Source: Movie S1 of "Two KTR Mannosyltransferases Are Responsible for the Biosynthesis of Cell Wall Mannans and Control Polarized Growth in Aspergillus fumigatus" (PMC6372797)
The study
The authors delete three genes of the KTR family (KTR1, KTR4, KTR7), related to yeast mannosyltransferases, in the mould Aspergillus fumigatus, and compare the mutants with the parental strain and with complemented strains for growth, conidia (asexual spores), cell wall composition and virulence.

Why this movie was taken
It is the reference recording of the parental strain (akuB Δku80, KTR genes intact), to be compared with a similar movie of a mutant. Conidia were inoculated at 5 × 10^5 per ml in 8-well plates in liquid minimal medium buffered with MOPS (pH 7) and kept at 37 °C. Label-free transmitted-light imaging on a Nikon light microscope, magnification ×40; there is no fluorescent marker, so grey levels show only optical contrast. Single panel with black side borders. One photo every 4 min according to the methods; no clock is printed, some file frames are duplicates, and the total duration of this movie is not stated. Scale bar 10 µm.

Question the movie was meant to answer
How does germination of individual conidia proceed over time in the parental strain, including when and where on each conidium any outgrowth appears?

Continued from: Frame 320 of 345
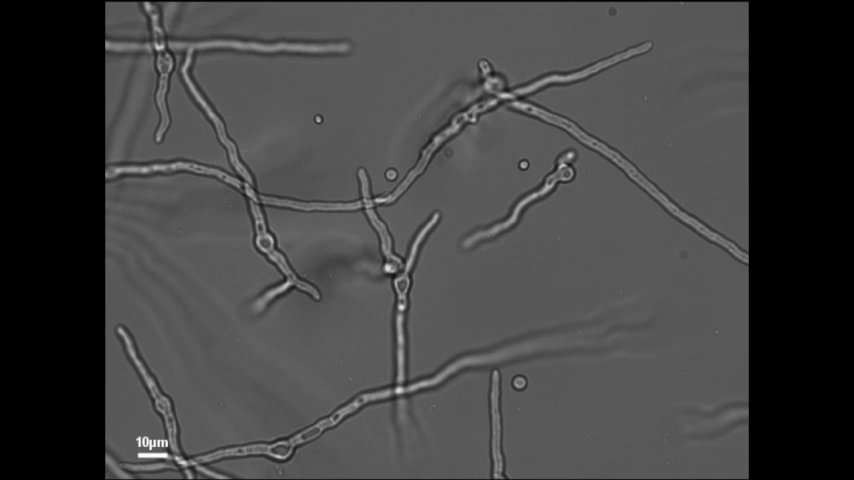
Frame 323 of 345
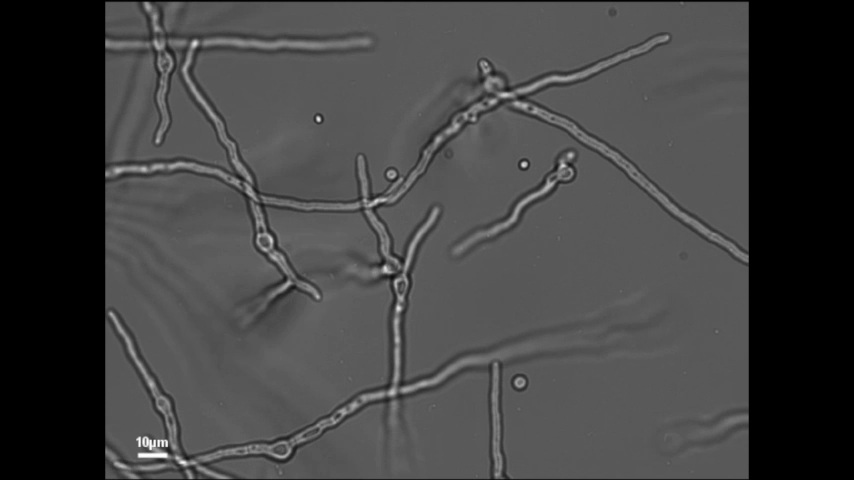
The two hyphae that met end to end are growing past each other. The tip of the lower left-edge hypha probably slides alongside the upper pair's third tube and emerges as a short spur beside an ungerminated conidium, a few µm beyond the overlap. A new branch from the third tube would look similar. Either way, growth continues after contact, so tip-to-tip fusion is now less likely, though side fusion is not excluded.

The lower pair keeps turning as its tubes extend: its upward tube gains about 4–5 µm and the tube beside the contact about 2, while the downward tube swings sideways by roughly 2 µm where it crosses the bottom germling's hypha. Drag from the crossing hyphae or force from its own tubes could turn it.

Allocation stays uneven. The mid-left branch gains perhaps 6–7 µm while blurring out of focus, and the tip ahead of it remains still. The far-right spore extends only its first tube, about 4–5 µm. The upper left-edge hypha and the upper pair's rising tube gain 7–8 µm. Four conidia remain ungerminated.

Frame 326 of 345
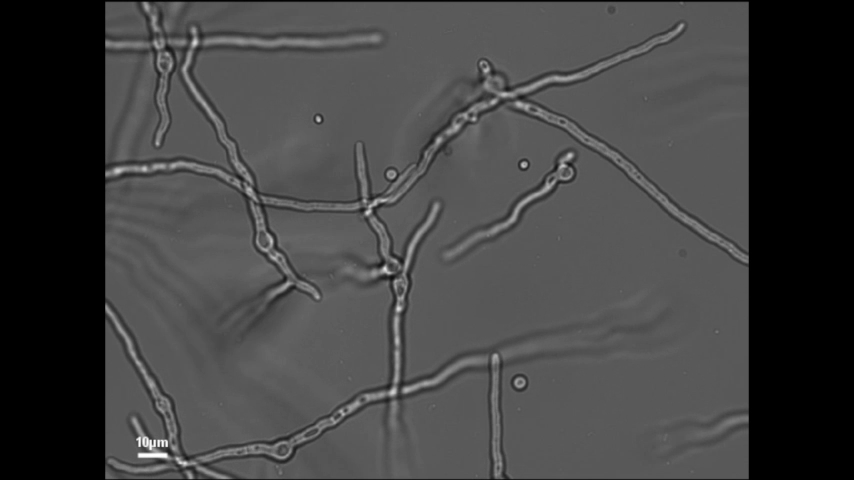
The germlings continue tip growth, and the meeting of the two hyphae now looks like growth side by side. The spur lengthens by about 6–7 µm, hugging the upper pair's third tube and pointing the way the lower left-edge hypha was travelling. That favours its tip sliding past, with no sign of tip-to-tip fusion, though a branch from the third tube remains possible.

Elsewhere the upper pair's rising tube gains about 6 µm, the lower pair's upward tube 4–5, and the mid-left upward tip about 4, taking it beyond the upper left-edge hypha, another crossing. The mid-left branch advances several µm while the tip ahead stays still, so vesicle supply probably still favours the branch. The upper left-edge hypha gains only about 3 µm, showing that fast tips also fluctuate.

A hypha that came in from the bottom edge has crossed the lower-left germling, and its tip now extends about 8 µm beside that cell, one more crossing without arrest. A separate blurred hypha at the bottom-left corner shifts out of view after the bottom germling's slower tube reaches it, so it was probably displaced.

Thin cross-lines stand in both tubes of the bottom germling, probably septa dividing them into compartments. Four conidia remain ungerminated.

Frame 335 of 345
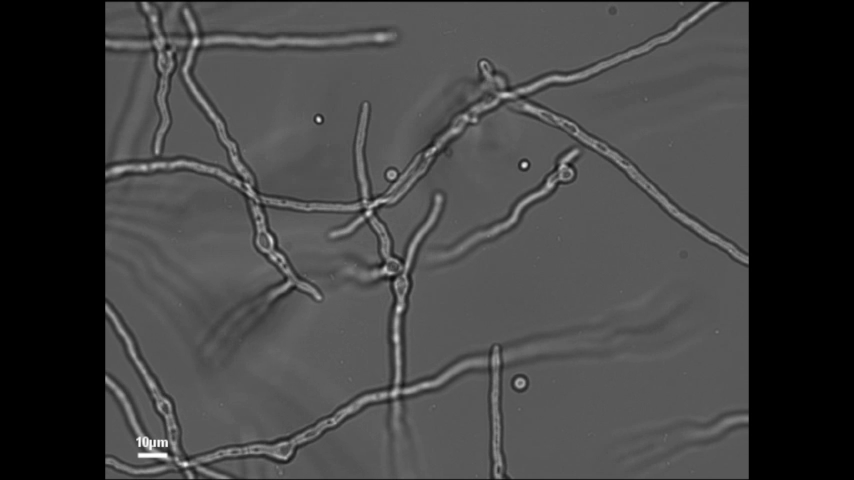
The hyphae that met end to end have now passed each other. The upper pair's third tube emerges across the lower pair's upward tube and steadily gains about 14 µm in its original direction, while the spur creeps on along its flank. With both tips accounted for, the spur is very probably the lower left-edge hypha's own tip, and tip-to-tip fusion is unlikely, though side fusion remains untested.

New polarity still arises on old wall. The bottom germling's spore, round before, becomes angular with a blunt point on its lower flank, probably a third emergence site, though slight turning could contribute. The upper-left spore, already bipolar, pushes a short point from its shoulder beside the first tube, probably a third site as well.

Supply again shifts between tips. The far-right spore's idle second tube resumes (about 2–3 µm) while its first gains about 7 µm and drifts out of focus. The lower pair's upward tube gains about 14 µm, the tube beside the contact only 2–3. The mid-left branch and opposite tip extend, but the tip ahead of the branch barely moves. Four conidia remain ungerminated, two of them still swelling.

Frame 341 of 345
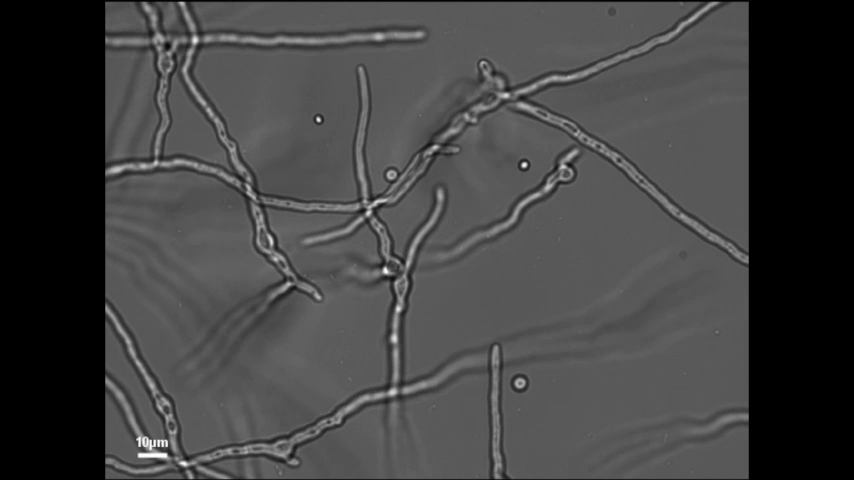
Outgrowths started earlier now become clear. On the bottom germling's spore, the blunt point lengthens into a projection of about 4–5 µm, confirming a third polarity site rather than mere turning. The upper-left spore's shoulder point also lengthens and now reaches the upper left-edge hypha. Beside the upper pair's third tube, a free tip emerges on the opposite side from the spur, just where the spur was heading, and extends to roughly 8 µm. It is probably the lower left-edge hypha's tip crossing its neighbour and growing on, which would argue against permanent adhesion or tip fusion, though a new lateral branch could look the same.

Growth remains concentrated in certain tips. The lower pair's upward tube gains about 12 µm and the third tube and upper left-edge hypha about 10 each, while the mid-left branch extends out of focus. The tip ahead of that branch, the far-right spore's second tube and the hypha from the bottom edge stay almost still, probably receiving few vesicles. The upper-left germling's downward tube reaches the lower left-edge hypha, outcome unresolved. Four conidia remain ungerminated.

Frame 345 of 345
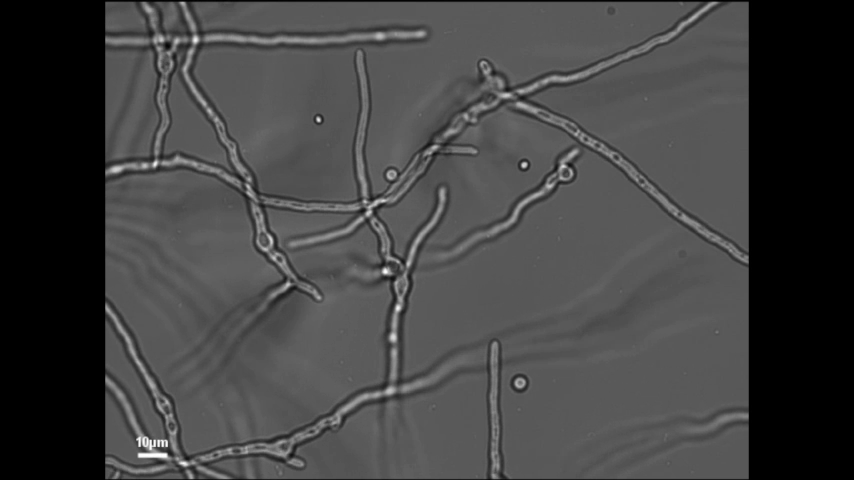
The germlings end the movie still extending at selected tips and starting new sites on older wall. The lower pair's upward tube and the upper pair's third tube each gain about 5 µm, and the free tip beside the latter steadily adds about 6, in a straight line away from its neighbour. This shows real growth, though its origin remains unproven. The bottom spore's third tube gains 2–3 µm. A small point appears on the lower left-edge hypha and a knob on the bottom germling's leading tube becomes clearer, both probably young lateral branches.

The upper left-edge hypha, recently fast, barely advances, so it has probably paused; the far-right second tube and the tip ahead of the mid-left branch stay still. The upper-left germling's downward tube does not emerge beyond the hypha it met, leaving fusion or arrest open.

Four of the eleven original conidia have no germ tube by the end, but only two still look dormant. The lower-right and central ones are swollen to about 6.6 and 5.9 µm, a stage the earlier spores passed shortly before polarising. For this strain, the reference is therefore staggered swelling, then polarisation, with several outgrowths per spore common and no visible bulge at a contact among the first ones.

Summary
A dormant conidium restarts metabolism, swells evenly under turgor, then probably focuses secretory vesicles on one patch of wall and extends from it as a tip-growing hypha. The spores were about 3–4 µm and highly refractive at frame 1. They dimmed one by one, mostly between about frames 15 and 131, and swelled to roughly 5–6 µm by frame 175 and 7–8 µm in the largest by frame 218. The first bulge appeared at about frames 204–207. By frame 261, seven of eleven original conidia and two later arrivals had germ tubes. About three in five file frames are distinct; if each distinct picture is one 4-min photo, the movie lasts about 13.7 h, with the first bulge at about 8 h and all nine tubes by about 10.4 h. That fits the first germ tube after 7 h and more than 90% by 11 h reported in minimal medium [PMC7825634].

Between frames 261 and 345, growth shifted between tips, second and third tubes emerged, probable septa formed, and a lateral branch grew on the mid-left germling (frames 301–310). Hyphae crossed other germlings repeatedly without stopping, and no fusion was demonstrated. Four original conidia formed no tube, but two of them activated late: the lower-right one dimmed from frame 219 and reached about 6.6 µm, and the central one faded from about frame 230 and reached about 5.9 µm by the end.

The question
The movie answers this largely. The sequence is clear: staggered isotropic swelling, first outgrowths (204–218), germ tubes on all nine early cells by 261, with the far-right spore last. In the touching pairs, three first tubes arose on the far side from the contact and one on the flank, roughly at right angles to it (204–261). Second tubes often arose opposite the first, as on the bottom and mid-left spores (261) and upper-left spore (281–290). Later outgrowths also appeared beside contacts (261–281), and third ones formed on the bottom and upper-left spores (323–345). Exact emergence on tilted or out-of-focus spores and population rates remain uncertain.

This movie alone does not show what the KTR genes contribute. In the companion Δktr4 movie, several conidia reach about 14–16 µm including the rim and keep widening after tubes have emerged, whereas the parental spores polarise at about 6–8 µm and then widen little.

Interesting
1. Touching conidia placed their first tubes away from the contact or on the flank. Local wall constraint or a diffusible signal might bias polarity, but chance is possible with two pairs. Confidence is low. Score many pairs against random placement, and repeat with inert beads as neighbours.

2. Tips within a germling paused and resumed, and the mid-left tip stopped as a branch grew behind it. Tips may compete for vesicles or polarity proteins. I am confident of the uneven growth, not of the mechanism. Image a labelled vesicle marker and Cdc42 reporter, then laser-ablate one tip and see whether the other accelerates.

3. Two conidia began swelling only as or after the first germ tubes appeared, while two stayed small and refractive. Their swelling is as large as that of earlier spores and their refractive neighbours did not change with them, so I am confident it is real. It suggests a wide spread of lag times; in other work the last germ tube came after 18 h [PMC7825634]. Inhibition by established neighbours, or loss of viability in the unchanged pair, remain possible. Record longer with a viability dye, vary spore density, and transfer laggards to fresh medium.

